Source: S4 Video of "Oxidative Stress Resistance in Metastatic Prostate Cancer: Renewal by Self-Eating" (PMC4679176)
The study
The authors expose human PC-3 prostate cancer cells (androgen-independent, no functional p53) to plumbagin, a compound that generates reactive oxygen species, and follow the cells for up to 48 h by imaging, flow cytometry and gene expression to study how they respond to the stress.

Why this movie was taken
It is a detail view from the time-lapse of cells in 2 µM plumbagin, used to follow the behaviour of individual cells. Imaging is label-free quantitative phase imaging on a Tescan Q-PHASE holographic microscope, 10x/0.30 objectives. No dyes are used; grey level reports cell mass density, from -0.6 (white) to 3.9 pg/µm² (black), so darker means more mass per area. The file opens with a text card, then shows a single panel. Scale bar 30 µm. A clock is printed top left (20:27 in the last frame), probably hours:minutes; imaging began immediately after plumbagin was added. The frame interval is not stated.

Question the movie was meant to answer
How do the shape and mass distribution of a plumbagin-treated cell change over time, and what becomes of the cell?

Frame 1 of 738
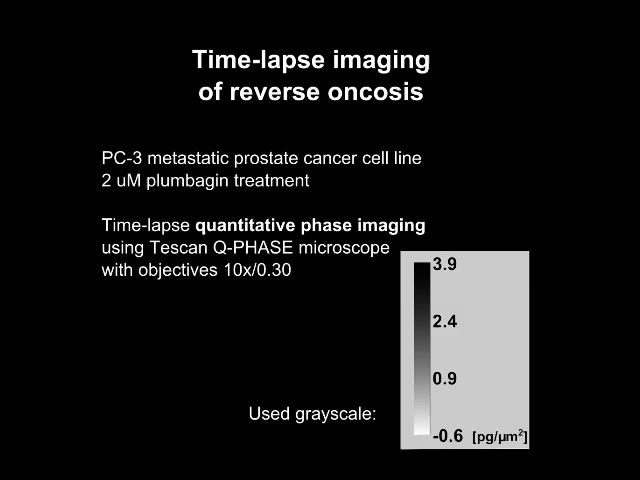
PC-3 cells are adherent prostate cancer cells that normally stay spread by pulling with actomyosin on their substrate attachments. They hold their volume because ATP-driven Na⁺/K⁺ pumps offset the osmotic pull of their trapped proteins, and glutathione and other thiol systems keep their oxidants in check. Plumbagin, a naphthoquinone, is known to redox-cycle, producing superoxide and peroxide, and to react with thiols. At 2 µM it tests whether these cells, lacking functional p53, can restore redox, ion and energy balance or will die.

Known outcomes of such stress include apoptosis, with shrinkage and blebbing, and oncosis, in which failing ion control lets water in, so that the cell swells and may rupture. The title card names "reverse oncosis", implying that swelling can be undone; that is the authors' interpretation, still to be judged from the cells.

The readout is dry mass per projected area, so a cell that rounds up should darken without gaining mass, and one that spreads should pale. Water entry alone adds no dry mass and dilutes the signal only if the cell's footprint widens, whereas leakage would remove mass.

No cell is visible yet, only the card and density scale, so the starting state of the cells remains unknown.

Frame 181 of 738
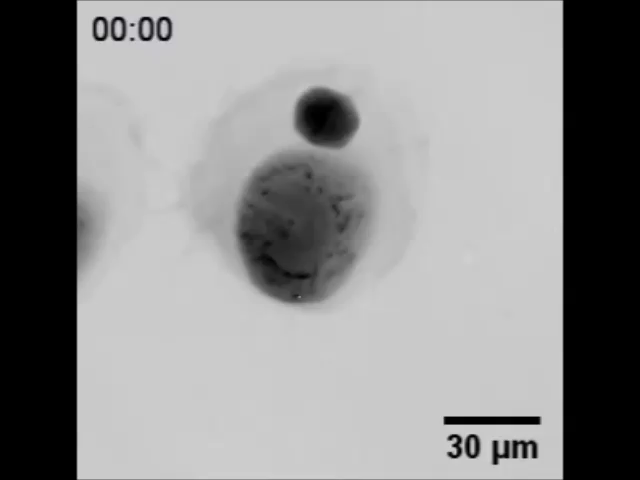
The central PC-3 cell starts as an unusually large, attached cell. Its dense body is about 40-50 µm across, and a thin, mass-poor lamella spreads around it to roughly 75 µm, so actin-supported spreading and substrate adhesion are probably still in place. Its body combines broad area with substantial mass density, so it holds more dry mass than the compact neighbour. Water entry cannot supply that, and a giant, perhaps polyploid cell, a type known in PC-3 cultures, fits better. If the clock's zero is the time of plumbagin addition, this size predates the drug and is not evidence of oncosis.

The neighbour, about 20 µm across and near the top of the density scale, lies within the lamella's outline. It is a rounded cell that could be mitotic, loosely attached or dying; one timepoint cannot decide. The sharp dark streaks in the large body may be dense organelles or phase-reconstruction errors, so I would not read them as damage.

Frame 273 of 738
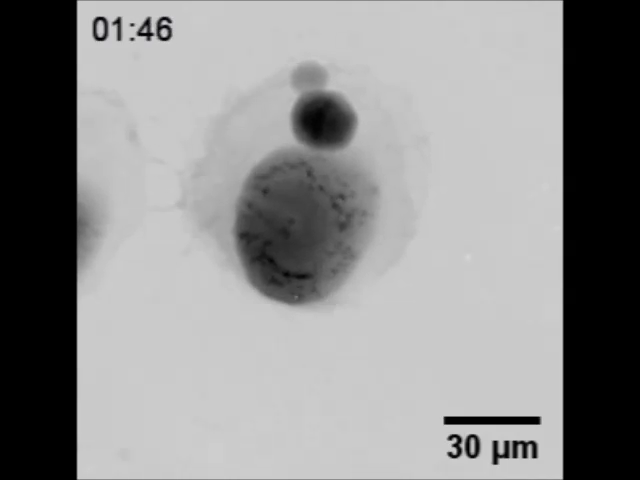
The small rounded cell is losing control of its surface: it pushes out a single bleb on the side away from the giant cell. The bleb appears at about 00:08 and widens steadily to about 11 µm by 01:46, without visibly retracting. In other cells, ordinary blebs swell within about a minute, then rebuild an actomyosin cortex and pull back. Growth over 90 minutes suggests that this membrane has come away from its cortex and that re-contraction is failing. The bleb is paler than its smaller thickness alone would explain, so it probably holds dilute cytoplasm. This favours early oncotic or other injury over routine mitosis, but late apoptosis can also make such blisters.

The giant cell is strikingly still. Its granules and probable nucleoli keep their places and its lamella hardly moves, whereas untreated PC-3 cells in this study crawl and change shape within tens of minutes. Transport and motility may therefore already be failing. From about 00:55 its body pales by roughly 4% while total dry mass holds, which fits slight redistribution rather than loss. A faint spot appears at the edge of its body from about 00:50 and persists.

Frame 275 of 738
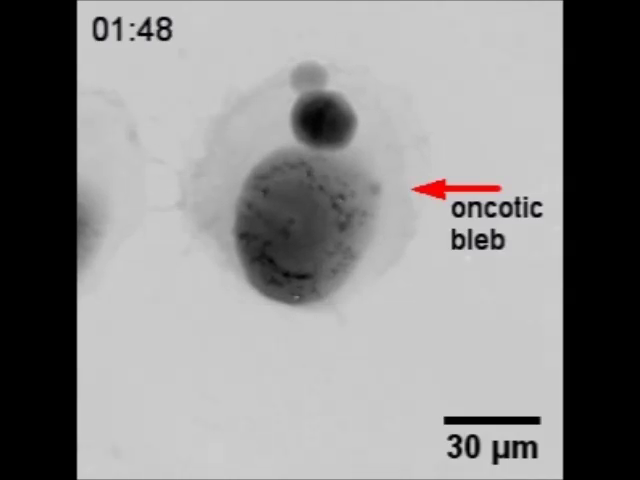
The giant PC-3 cell may now be starting to lose local control of its surface: the small spot that has sat at the edge of its dense body for about an hour, where the body meets the lamella, becomes more distinct at about 3 µm across. The authors label it an oncotic bleb. Its sharpening within two minutes, after long quiet, suggests that a weak point is beginning to give way.

A bleb forms where internal pressure pushes membrane off a weakened actin cortex. Plumbagin could weaken the cortex by oxidising thiols on actin and its linkers, or by lowering ATP, but neither is measured here. The spot holds more mass per area than the rim around it, as expected if cytoplasm bulges upward, though an organelle moving into the edge would look similar. "Oncotic" is still the authors' interpretation: the body and lamella have not visibly widened. Continued growth would support it, whereas prompt retraction would suggest ordinary blebbing.

The small cell and its bleb are essentially unchanged.

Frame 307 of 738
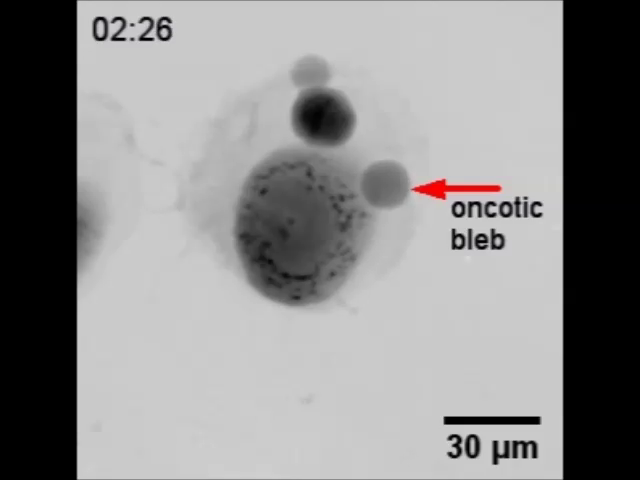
The giant cell is inflating a true bleb, growing from about 3 to 15 µm across in 38 minutes without retracting, which rules out a displaced organelle and argues against ordinary blebbing. Its widening slows, but if it is roughly spherical, volume enters fairly steadily, at nearly 50 µm³ per minute. Pressure is probably pushing cytosol beneath membrane where no contractile cortex has re-formed.

From about 01:56 the bleb nearly doubles in diameter yet gains only about a quarter in mass per area, so its contents are being diluted as it grows. It also stays smooth while the dense granules remain in the body. The body pales by about 6%, a loss close to the roughly 150 pg the bleb comes to hold, while the total barely changes. Cytosol is therefore moving from body to bleb, with water added. The body has not visibly swollen, so whole-cell oncosis is still unproven.

The granules persist around a smooth oval, fitting organelles or lipid droplets around a large nucleus. The lamella persists, so adhesion appears to hold.

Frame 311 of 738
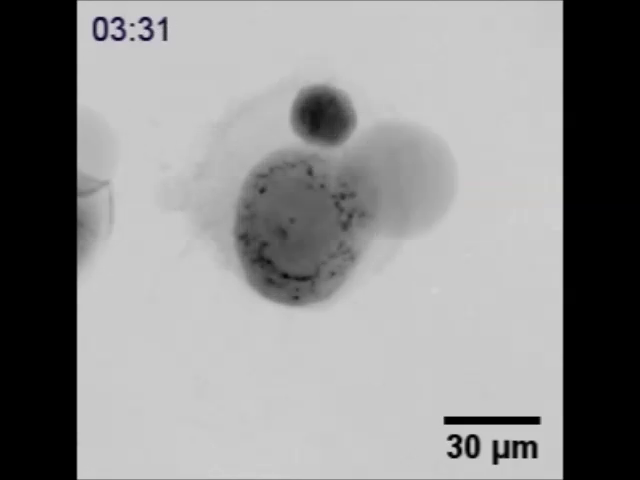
The giant PC-3 cell has gone from local blebbing to major swelling: its bleb widens from 15 to about 37 µm in 65 minutes. Almost all of this falls in a recording gap between 02:30 and 03:31, so the path of growth is unseen. As a sphere it gains roughly 25,000 µm³, averaging about 380 µm³ per minute, far faster than before. That volume probably rivals the body's, whose outline barely changes, so most of the water likely came from outside. This strengthens the case for oncosis; in ovarian cancer cells, 10 µM plumbagin inhibits the Na⁺/K⁺ pump (PMC7659016), but ion control is not measured here.

The bleb's contents are nearly five-fold more dilute, yet its estimated mass roughly triples, so cytosol also flowed in. The body is the likely source: over the nucleus it pales by nearly a fifth, while its granules stay behind. The combined dry mass of the two cells falls by about 6%, so some material has escaped.

The small cell loses its bleb during the gap and pales by about a tenth, favouring rupture or detachment over retraction. A neighbour now bears a pale dome too, suggesting a shared response.

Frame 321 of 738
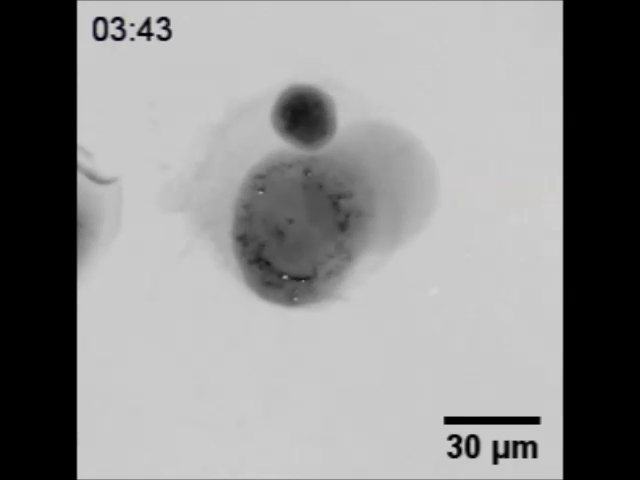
The giant PC-3 cell keeps taking up water. Its bleb widens from about 37 to 42 µm in 12 minutes, which for a sphere is roughly 900 µm³ per minute, more than double the earlier average though sensitive to small measuring errors. It stays pale and smooth, and the body barely changes outline, so dilute fluid from outside is still the best explanation.

The bleb also settles back over the body. Its far side moves about 6 µm inward while a new curved edge crosses the nuclear region. The darker area there is therefore added mass from overlap, not chromatin condensing. The bleb probably pivots on a narrow attachment, having little cortex to hold it in place. Bright specks beside the densest granules look like phase-wrapping errors, not vacuoles.

The small cell shifts a similar distance the same way, so it is probably loosely attached and carried by the bleb. The edge neighbour's dome pales abruptly in place by 03:35 and is gone by 03:37, leaving curved strands where it met the cell. That pattern favours rupture and emptying over detachment or movement out of view.

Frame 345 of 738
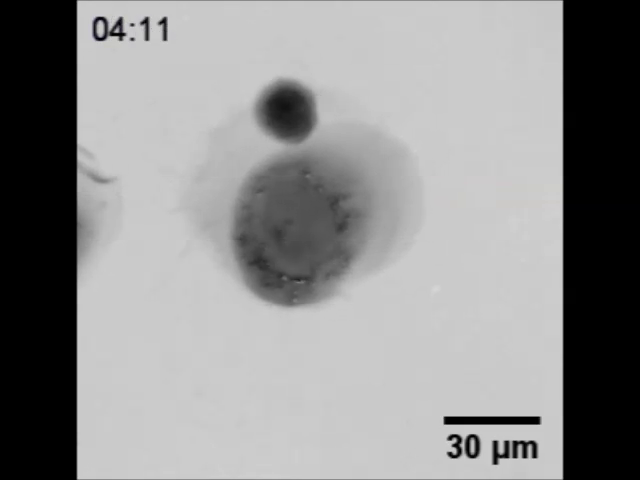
The giant PC-3 cell is still taking up water while its bleb spreads further over the body. Traced as one circle, the bleb widens from about 42 to 52 µm in 28 minutes, while its inner edge advances right across the nucleus. Its top-to-bottom span grows too, which argues against the curved edge being a swelling nucleus. As a sphere, it gains roughly 1,200 µm³ per minute, so inflow has neither stopped nor reversed.

The exposed bleb pales slightly despite being thicker, so its contents are still being diluted. The body keeps its outline, and the darkening over the nucleus is overlap rather than chromatin condensation. Total dry mass meanwhile drops by about 3%, all from the giant cell rather than the small one. Its membrane is probably already slightly leaky, though thin margins that fade from detection could contribute.

The far lamella margin retracts gradually by about 5 µm, so adhesion is weakening there; its freed membrane may supply the bleb. The small cell stays compact and drifts about 6 µm toward that side, probably still pushed by the bleb.

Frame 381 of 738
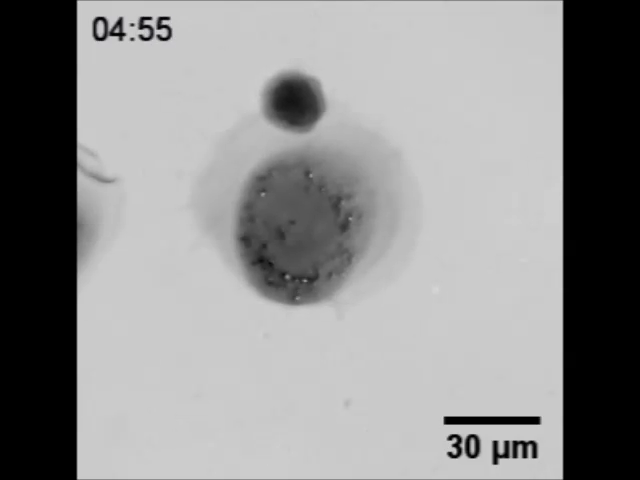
The giant PC-3 cell's bleb is becoming more dilute and wrapping over the body rather than simply pushing outward. Its outer edge hardly moves over 44 minutes, while the margin beside the small cell advances about 3-4 µm, and its exposed part pales gradually. After crossing the nucleus, its added density now appears over the far side of the body, so the bleb probably overlies almost the whole body and has widened beyond 52 µm; its edges are too blurred for a firm volume.

Continued water entry explains the dilution, but slow leakage also contributes: the giant cell's dry mass falls by about another 3%, while the small cell's stays constant. There is no collapse that would mark wide rupture. The body keeps its shape, with no sign of chromatin condensing.

The far lamella margin retracts another 2-3 µm, consistent with weakening adhesion. The small cell moves about 4 µm, mainly away from the body, as the bleb margin advances, but partly back from the far side, so the bleb is not pushing it steadily one way. A paler rim appears on it from about 04:33, possibly a new bleb.

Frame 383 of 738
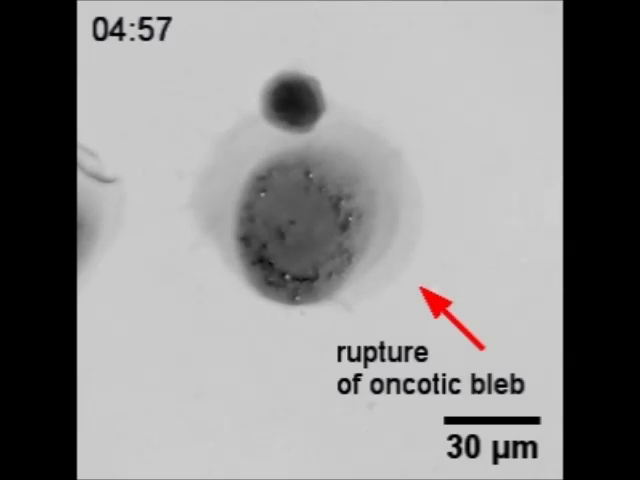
The giant PC-3 cell shows no visible collapse of its bleb over these two minutes, although the authors mark a rupture here. The bleb's outer margin stays in place and its pale interior keeps much the same density, while the body retains its outline and granules. A tear would be plausible, because membrane stretched by hours of water entry has little cortex to support it and can widen only a few percent before breaking, once its reserves are used up.

The bleb is faintest near the arrow, almost matching the medium, so a small leak there could release little detectable mass. The label may mark the onset of rupture, or slow leakage may already have contributed to the earlier paling. Prompt shrinkage or folding of the margin would support rupture; falling body mass would suggest that the leak reaches the main cytoplasm rather than being sealed off.

A thin strand below the body changes angle, probably a loose membrane tether or debris. The small cell is essentially unchanged.

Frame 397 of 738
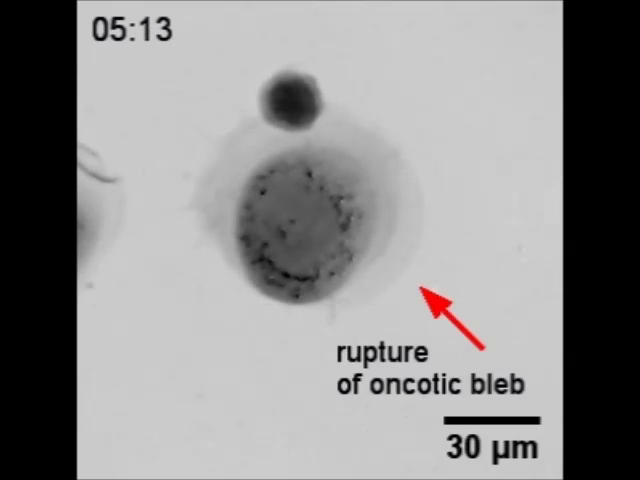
The giant PC-3 cell's bleb has nearly stopped changing, without collapsing. Over 16 minutes its outer margin stays in place, its pale interior hardly changes and the cell loses less than 1% of its dry mass, so the prompt shrinkage that would have confirmed the authors' rupture is absent. Other plumbagin-treated cells in this study show blebs that pale abruptly yet keep a round outline, so a torn bleb need not fold up; but this bleb does not pale abruptly either. A very small leak is still possible. Alternatively, the dilute contents may now be close to osmotic balance with the medium, which would remove the drive to swell without a tear.

The body keeps its outline, density and ring of granules, so any leak has not drained the main cytoplasm further; a narrow neck or membrane resealing might protect it, but neither is visible. Several bright specks beside granules turn dark one after another as the field drifts slightly, which fits phase-wrapping errors and focus drift rather than a change in the organelles.

The small cell stays compact and dense.

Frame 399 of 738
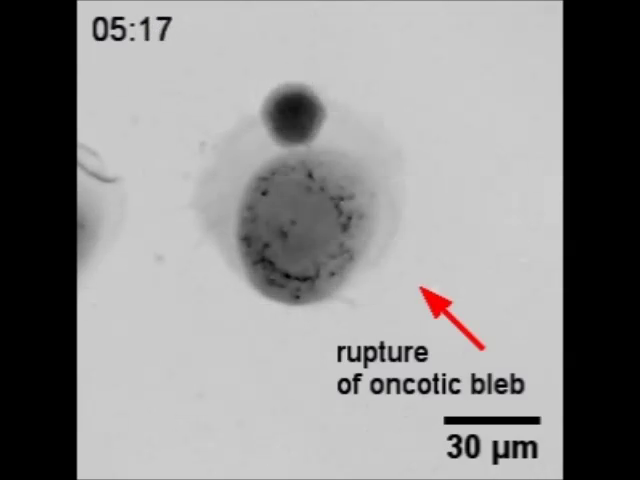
The giant PC-3 cell's bleb now gives way. Within four minutes its outer margin, steady since before the rupture label, disappears on the side opposite the far lamella. It leaves a soft edge about 6 µm further in, where a fainter contour already lay. About 380 pg, or a tenth of the two cells' dry mass, vanishes at once, while the small cell loses none. So steep a loss favours membrane tearing and fluid escaping over osmotic shrinkage or cortex-driven retraction, neither of which removes dry mass; in other prostate cells, a steep mass drop likewise marks plasma-membrane rupture (PMC6994697). No such drop came with the label, so the label precedes the main rupture by some 16-20 minutes.

The body pales by about 7-8% as the bleb lying over it empties, ending only slightly below its level before the bleb covered it. Most of the loss is therefore bleb fluid, not main cytoplasm. The remaining pale skirt is probably lamella, perhaps with collapsed bleb membrane.

The small cell moves about 4-5 µm toward the body, as expected if the bleb was propping it away or collapsing membrane pulled it.

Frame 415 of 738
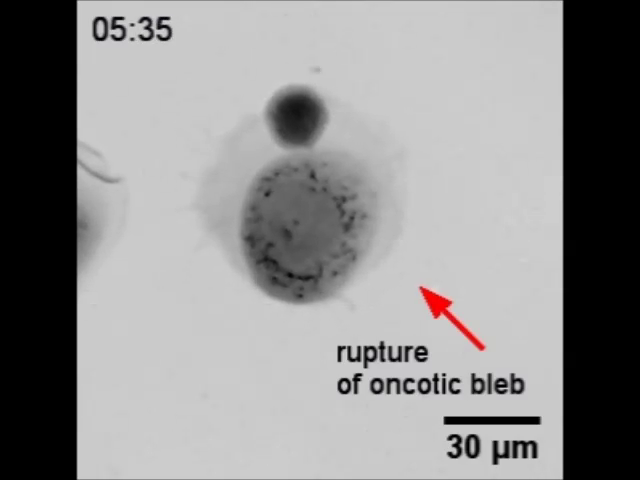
The giant PC-3 cell settles into a quiet state after losing its bleb. Dry mass drains by a further 3-4% over these 18 minutes, mostly in the first few, and then nearly levels off; no new bleb inflates, and the body keeps its outline and granule ring. This tail fits the last bleb fluid and loose cytosol escaping.

The levelling does not show that the body has sealed. Since the start, its nuclear region has lost nearly 30% of its mass per area, so the most mobile protein may already have gone into the bleb and then the medium, leaving material that cannot diffuse away. Other cells can close membrane wounds within seconds to minutes by calcium-triggered repair, which is possible here, as is a bleb neck that had already closed. An open cell with a gelled or cross-linked interior would look much the same, so survival is unproven.

The pale skirt stays spread, with fine spikes along its far margin that are probably retraction fibres or relics of earlier adhesion. The small cell remains compact and dense. Its slight displacement is shared by the other cells, so it is not migrating.

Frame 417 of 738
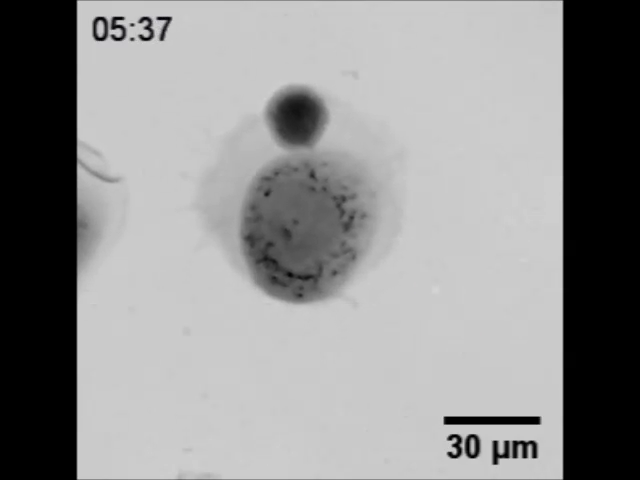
The giant PC-3 cell stays quiet for these two minutes: its body, granule ring and lamella skirt keep their outline and mass density, and no new bleb appears. Only the authors' rupture label goes, and the medium it covered shows no remaining bleb outline. The collapsed membrane has therefore probably folded against the cell or been shed, although a membrane sheet this thin could carry too little mass to detect.

The granules hold almost the same positions, so they are probably confined by a structured cytoplasm rather than floating in a watery one. That fits a body that kept its contents when the bleb was lost. It does not show that the cell is alive: motor-driven transport, which would be better evidence, is not apparent here, and oxidatively cross-linked cytoplasm could also hold granules still. Renewed lamella movement or respreading would be a stronger test of recovery. The small cell remains compact and dense.

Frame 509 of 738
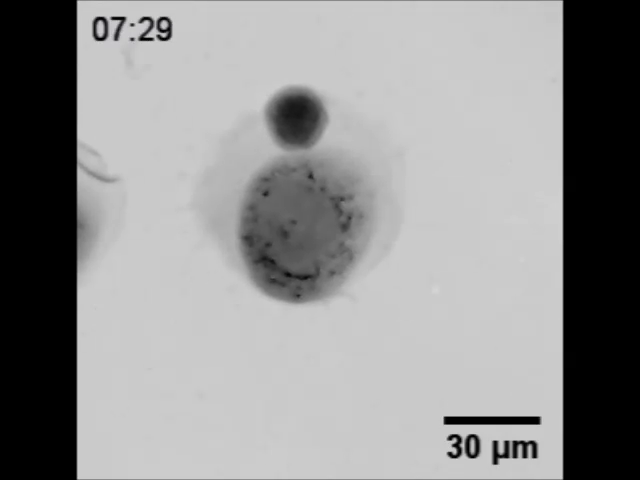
The giant PC-3 cell stays arrested for nearly two hours, neither swelling again nor recovering. The granules around the nucleus keep almost the same arrangement, down to the dense arc along one side, and the lamella and its spikes neither ruffle nor respread. In living cells, motors and ATP-driven stirring usually rearrange organelles within minutes, so ATP is probably very low or the cytoplasm has set, perhaps through oxidative cross-linking. Since the granules were already still before the bleb formed, the arrest did not begin with the rupture. This shifts the balance toward a dying or dead cell, although reversible energy depletion remains possible.

The body, already paler than at the start, now loses only about 1% more dry mass. What remains is either enclosed by membrane or too firmly held to diffuse away. The nucleus keeps its smooth oval and likely nucleoli, without the condensation or fragmentation expected of apoptosis.

Specks on the granules turn bright and then dark again while granule contrast softens and recovers with small shifts of the whole field, so focus drift is the likeliest cause. The small cell remains compact and dense, with no new bleb.

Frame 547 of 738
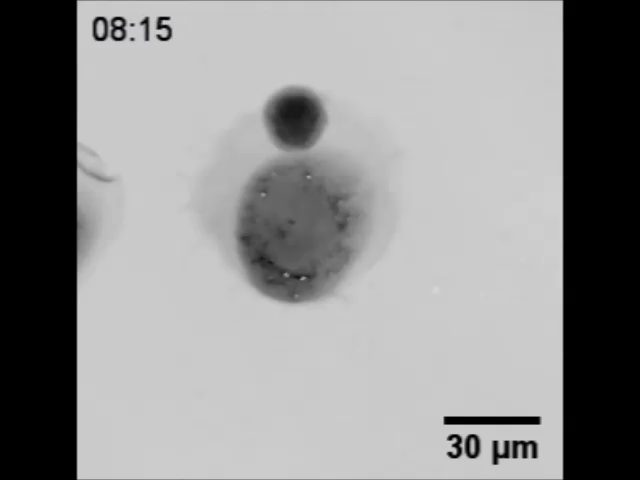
The giant PC-3 cell remains arrested for another 46 minutes, with no new bleb, respreading or clear loss of mass. The nuclear oval, its likely nucleoli and the surrounding granules keep their relative positions, which again fits very low ATP or a set cytoplasm better than active recovery. The material between the granules holds its density, so the bulk of the cell's contents is still retained, and the nucleus does not condense or fragment.

The granules along the nucleus soften, mainly after 07:57, and several of the densest acquire bright centres one after another. Organelle swelling or breakdown could blur them, but the abrupt bright centres are phase-wrapping errors, and a similar softening reversed earlier, so focus drift remains likelier than new injury.

The lamella's spikes persist while its far margin becomes less distinct, without clear retraction beyond the small shift shared with the small cell. That neighbour stays compact and dense.

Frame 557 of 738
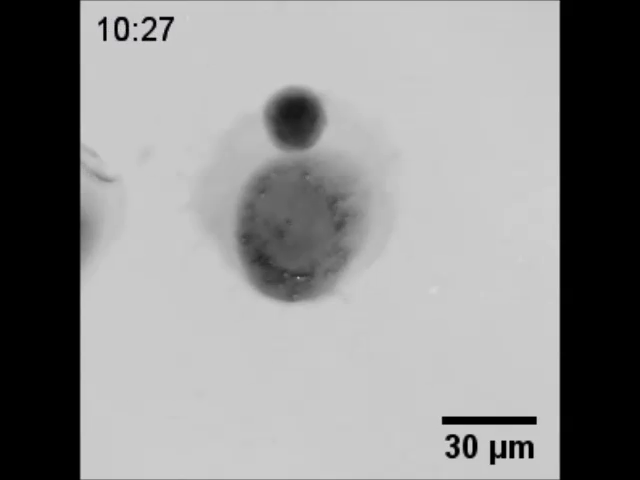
The giant PC-3 cell shows no sign of recovery or breakdown across a jump of about two hours in the clock, from 08:23 to 10:27. The nucleus, its likely nucleoli and the dense arc of granules beside it keep almost the same places, the lamella and spikes neither ruffle nor respread, and no new bleb appears. The body keeps its density, so its mass has not drained away.

If so, crosslinked cytoplasm or very low ATP, probably in a dead or dying cell, becomes likelier than a brief energy failure. However, this first picture after the cut may still carry over image content from before it, because even fine detail in the small dense cell is nearly identical, so the next frames must confirm that the cell was really this still.

Several bright specks on granules fade as granule contrast softens; these wrapping errors have come and gone before, so they do not show organelle repair or loss.

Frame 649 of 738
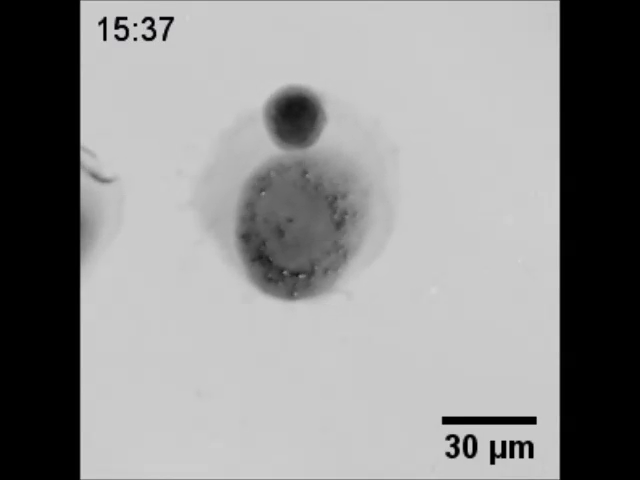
The giant PC-3 cell stays arrested for another five hours, and the successive views settle my doubt about the cut: this is real stillness, not carried-over image content. The nuclear oval, its likely nucleoli and the granules around it keep the same relative places, the lamella neither ruffles nor respreads, and no bleb forms. A living cell would hardly go this long without visible organelle transport or edge movement, so temporary energy failure now looks unlikely and death is the better reading, although no viability marker confirms it.

Dry mass falls by no more than about 1%. That does not contradict necrosis with an open membrane: the cell had already lost more than a quarter of its mass by the time the bleb collapsed and drained, and what remains may be the part that cannot escape, such as nucleus, organelles, cytoskeleton and protein perhaps cross-linked by plumbagin's oxidants. A resealed membrane would look the same. The nucleus shows no condensation or fragmentation.

Granule contrast sharpens by 11:17, softens by 12:17 and recovers again, so focus drift explains it better than organelle damage. The small cell stays compact, dense and equally inactive.

